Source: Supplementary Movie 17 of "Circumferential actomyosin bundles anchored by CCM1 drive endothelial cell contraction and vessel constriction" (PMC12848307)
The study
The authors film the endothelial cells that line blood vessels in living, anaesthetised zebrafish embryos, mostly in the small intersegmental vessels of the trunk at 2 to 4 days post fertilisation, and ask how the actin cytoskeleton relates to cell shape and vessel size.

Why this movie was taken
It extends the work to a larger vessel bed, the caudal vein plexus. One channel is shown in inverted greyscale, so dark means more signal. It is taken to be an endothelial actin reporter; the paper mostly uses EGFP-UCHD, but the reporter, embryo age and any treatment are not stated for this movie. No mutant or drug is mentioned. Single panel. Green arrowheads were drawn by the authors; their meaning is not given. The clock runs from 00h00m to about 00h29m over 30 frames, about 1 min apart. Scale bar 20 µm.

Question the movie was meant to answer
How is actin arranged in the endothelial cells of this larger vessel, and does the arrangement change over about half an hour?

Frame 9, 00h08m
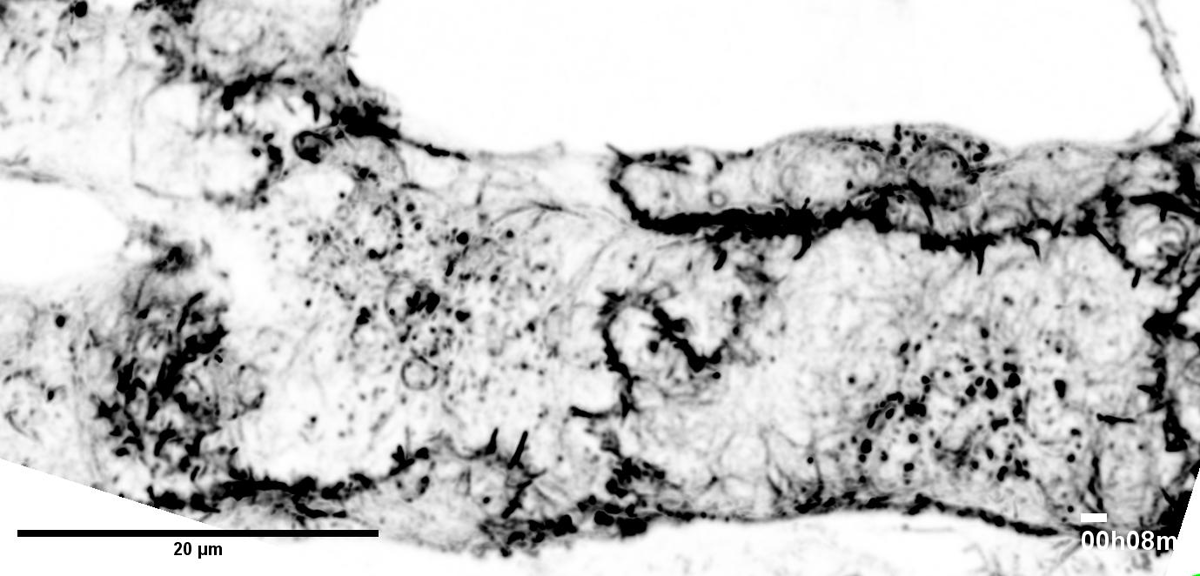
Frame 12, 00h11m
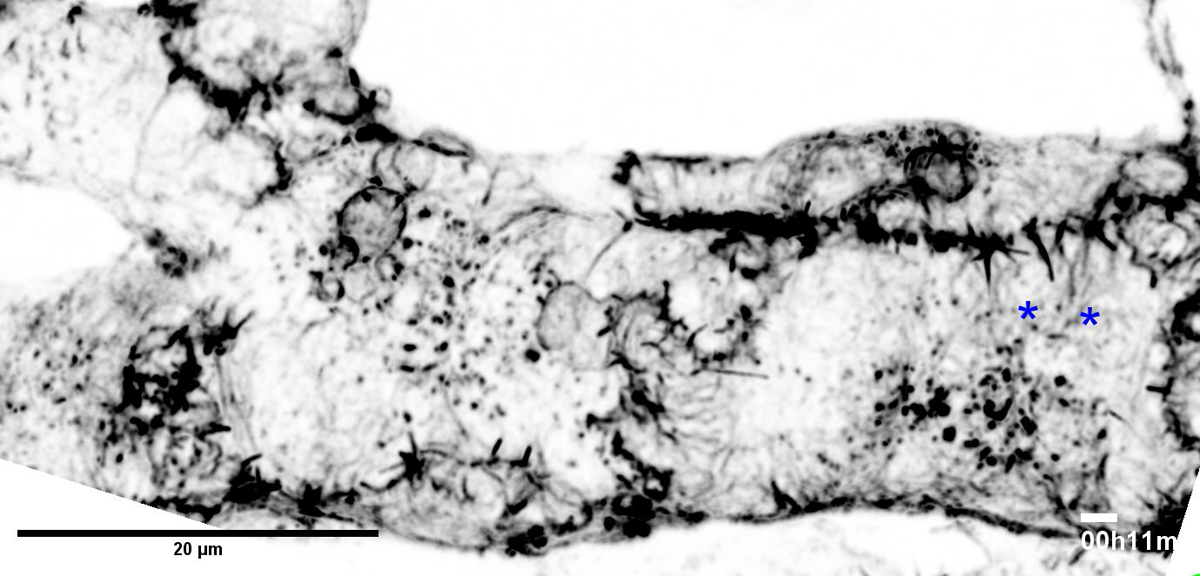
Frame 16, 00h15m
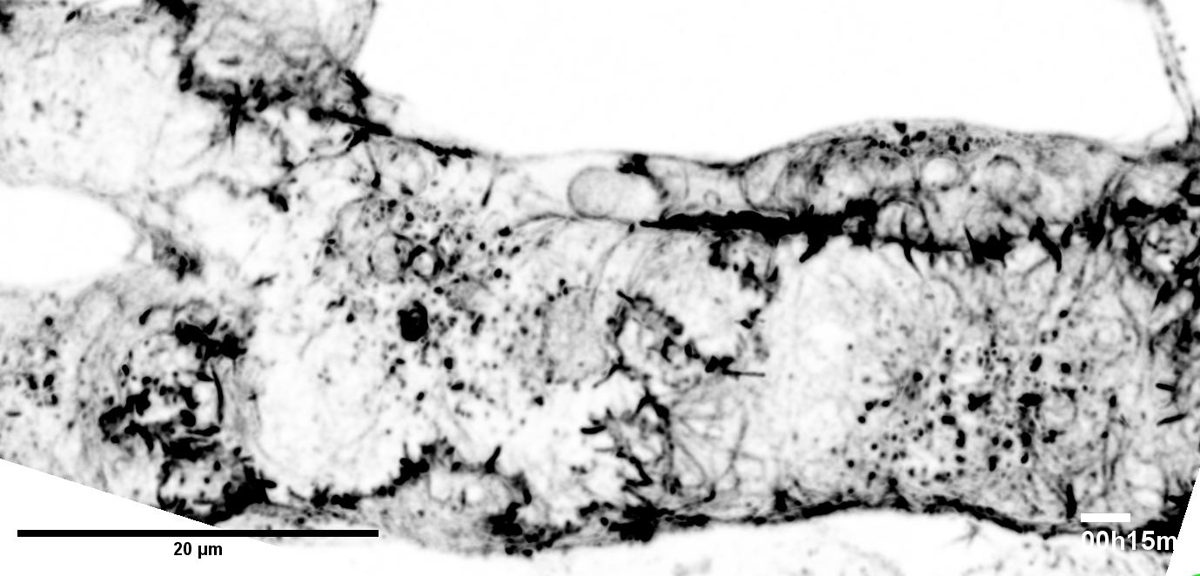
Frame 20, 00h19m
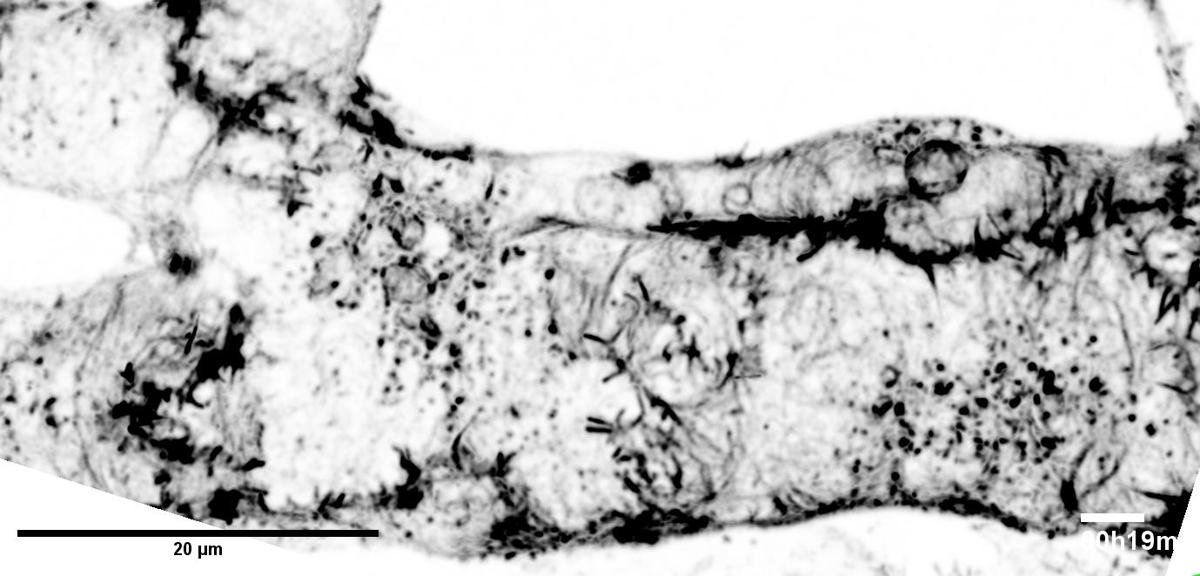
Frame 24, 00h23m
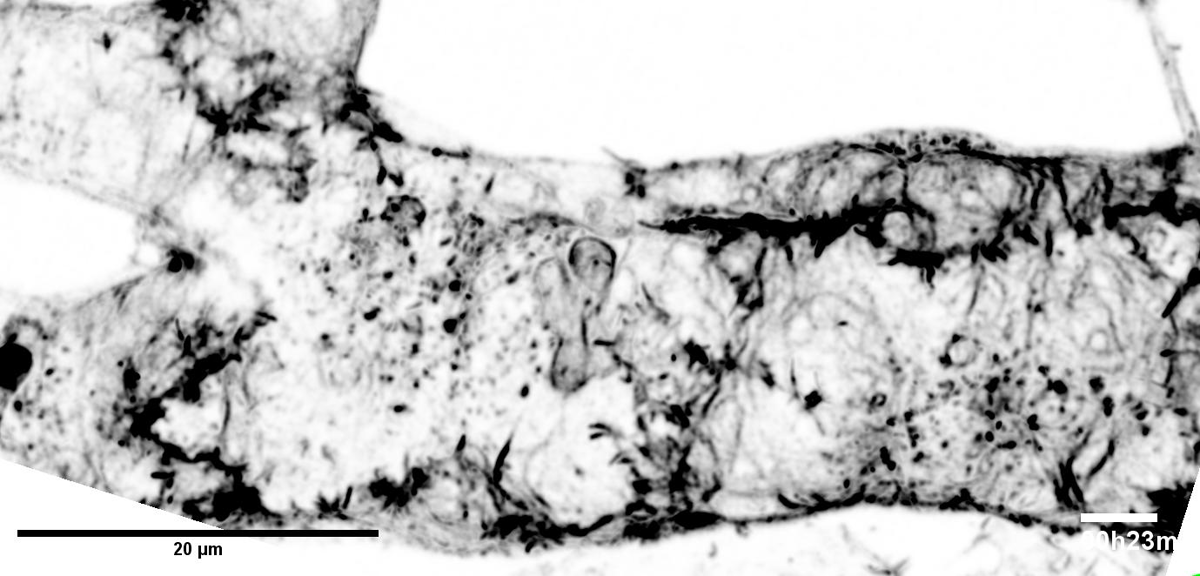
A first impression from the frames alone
One site hosts a series of progressively smaller rings, ending in sub-micron to micron rings. Seen: a large ring (about 4.5 µm at 5 min) recurs and narrows here until about 21 min. Small round rings, about 1 µm or less, then appear in the same area at about 24-28 min, with a second one close by at 27-29; these small rings are not in the earlier notes. Inference: a large pocket may shrink or split into smaller vesicles with an actin burst at each step. A favoured assembly site would look similar.

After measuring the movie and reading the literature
Actin-ringed vein-cell pocket shrinks, then reappears large
In one vein-lining cell of a living zebrafish, an actin-coated round pocket shrinks from about 4 to 2 micrometres, a large ring appears again at the same spot and shrinks to about 2.5, and small 1-micrometre rings follow, though their link to it is unproven.

The first reader saw one place in a caudal vein cell carry a large actin ring that becomes steadily smaller and ends as tiny rings. The rings are real, the single series is not. Nothing is there at frame 5; at frame 6 a heavily coated ring of about 4.2 µm fills the bulge. It is re-coated and widens at frames 10-11, then falls to about 2 µm by frame 15. A pale void remains at frame 16, no dark ring at 17-18, and a 3.9 µm ring at frame 19. A faint outline at frame 17 leaves open whether the old pocket refilled or a new one formed.

The second episode is ordered down to 2.5 µm at frames 22-23. Rings of 1.4 to about 1 µm are then seen at frames 25-29 in nearly the same place. The link is unproven: frame 24 shows no small ring, the tissue shifts about 7 px, and ring A beats the random-site 95th percentile in only one frame, 28. Ring B appears beside another dark structure. Splitting of the large pocket is therefore unsupported.

Other pockets give mixed support. Of three sites followed, two shrink. The second is marked by the authors as a bulb; it goes from 4.2 µm to about 1 µm by frame 24, disappears, and a 2.7 µm pocket is there by frame 28. Its rim is pale, so a heavy coat is not required. The third, also marked, stays and becomes lobed. Four movies of other vessels show no such series, but none is of the caudal vein.

My preferred reading, at about even odds, is inverse-bleb-like pockets that retract. The same group has described low actin in young blebs and reassembly before retraction, and giant vacuoles are modelled to collapse in 4-6 minutes. Closed macropinosomes losing fluid are a serious rival, since this endothelium is known to be endocytic and macropinosomes carry and shed actin coats. What is seen is size, place and coat over time. Membrane identity, connection to the lumen, contraction by actin and depth are untested, and a single actin channel in projection cannot settle them.

The source figure for this movie names bulbs, but the passages found give no size course or return. What is left as new is modest: the timing and the return of pockets at two places in one embryo.

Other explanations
1. Closed macropinosomes or large endocytic vacuoles losing volume, about 30%. For: caudal vein scavenger endothelium is strongly endocytic (background; abstract PMC9665412); the neighbouring cell is full of transient coated rings of mixed size; macropinosomes carry actin coats and are squeezed. Against: in that study the phase coinciding with actin reorganisation is about 40 s; no uptake tracer here. Not excluded.
2. Unrelated rings at one busy place, about 15%. For: many rings in the movie, 1 min sampling, no small ring at frame 24, ring B arising by another structure, and ring A weak against random sites. Against: ordered decline over frames 19-23 and a second shrinking site.
3. Projection or focus artefact, about 3%. For: the tissue shift at frames 23-25. Against: site 1 and site 2 decline at partly different times with nearly level sharpness. Depth untested.
4. Actin flashes on one long-lived phagosome or engulfed cell, about 2%. For: coat fades and returns at frames 9-11. Against: large size changes.

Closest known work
Nearest: PMC7603353 (opened, passages), same group, zebrafish endothelium. Same: pale bleb, actin reassembly, shrinkage; it also summarises inverse blebs retracted by local actomyosin. Differs: its actin kinetics are from basal blebs with Marcksl1 overexpression, mainly in intersegmental vessels. Left as new: the size course and return at a fixed place, in caudal vein cells with no stated perturbation.
PMC9944300 (opened, passages): model of giant vacuoles as inverse blebs, collapse in about 4-6 min; other tissue.
PMC8590015 (opened, passages): actin coats and squeezing of macropinosomes in cultured cells; shorter events.
The original inverse-bleb paper (reference 9 of PMC7603353) was searched for by title, not returned, not opened. PMC12848307 (source, opened) labels bulbs only.

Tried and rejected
Unconstrained circle search and ridge contour followed inner edges or nearby dots for large rings, so those sizes are not used. A single series from about 4.5 to below 1 µm is rejected by the reset at frames 17-19. Ring B budding from ring A: no intermediate, beside a separate hook. A general rule that bulbs shrink: rejected by site 3. 'A new pocket forms each time', kept in my first draft, is withdrawn: re-inflation is not excluded. Repeated frames, bleaching and gross defocus excluded.

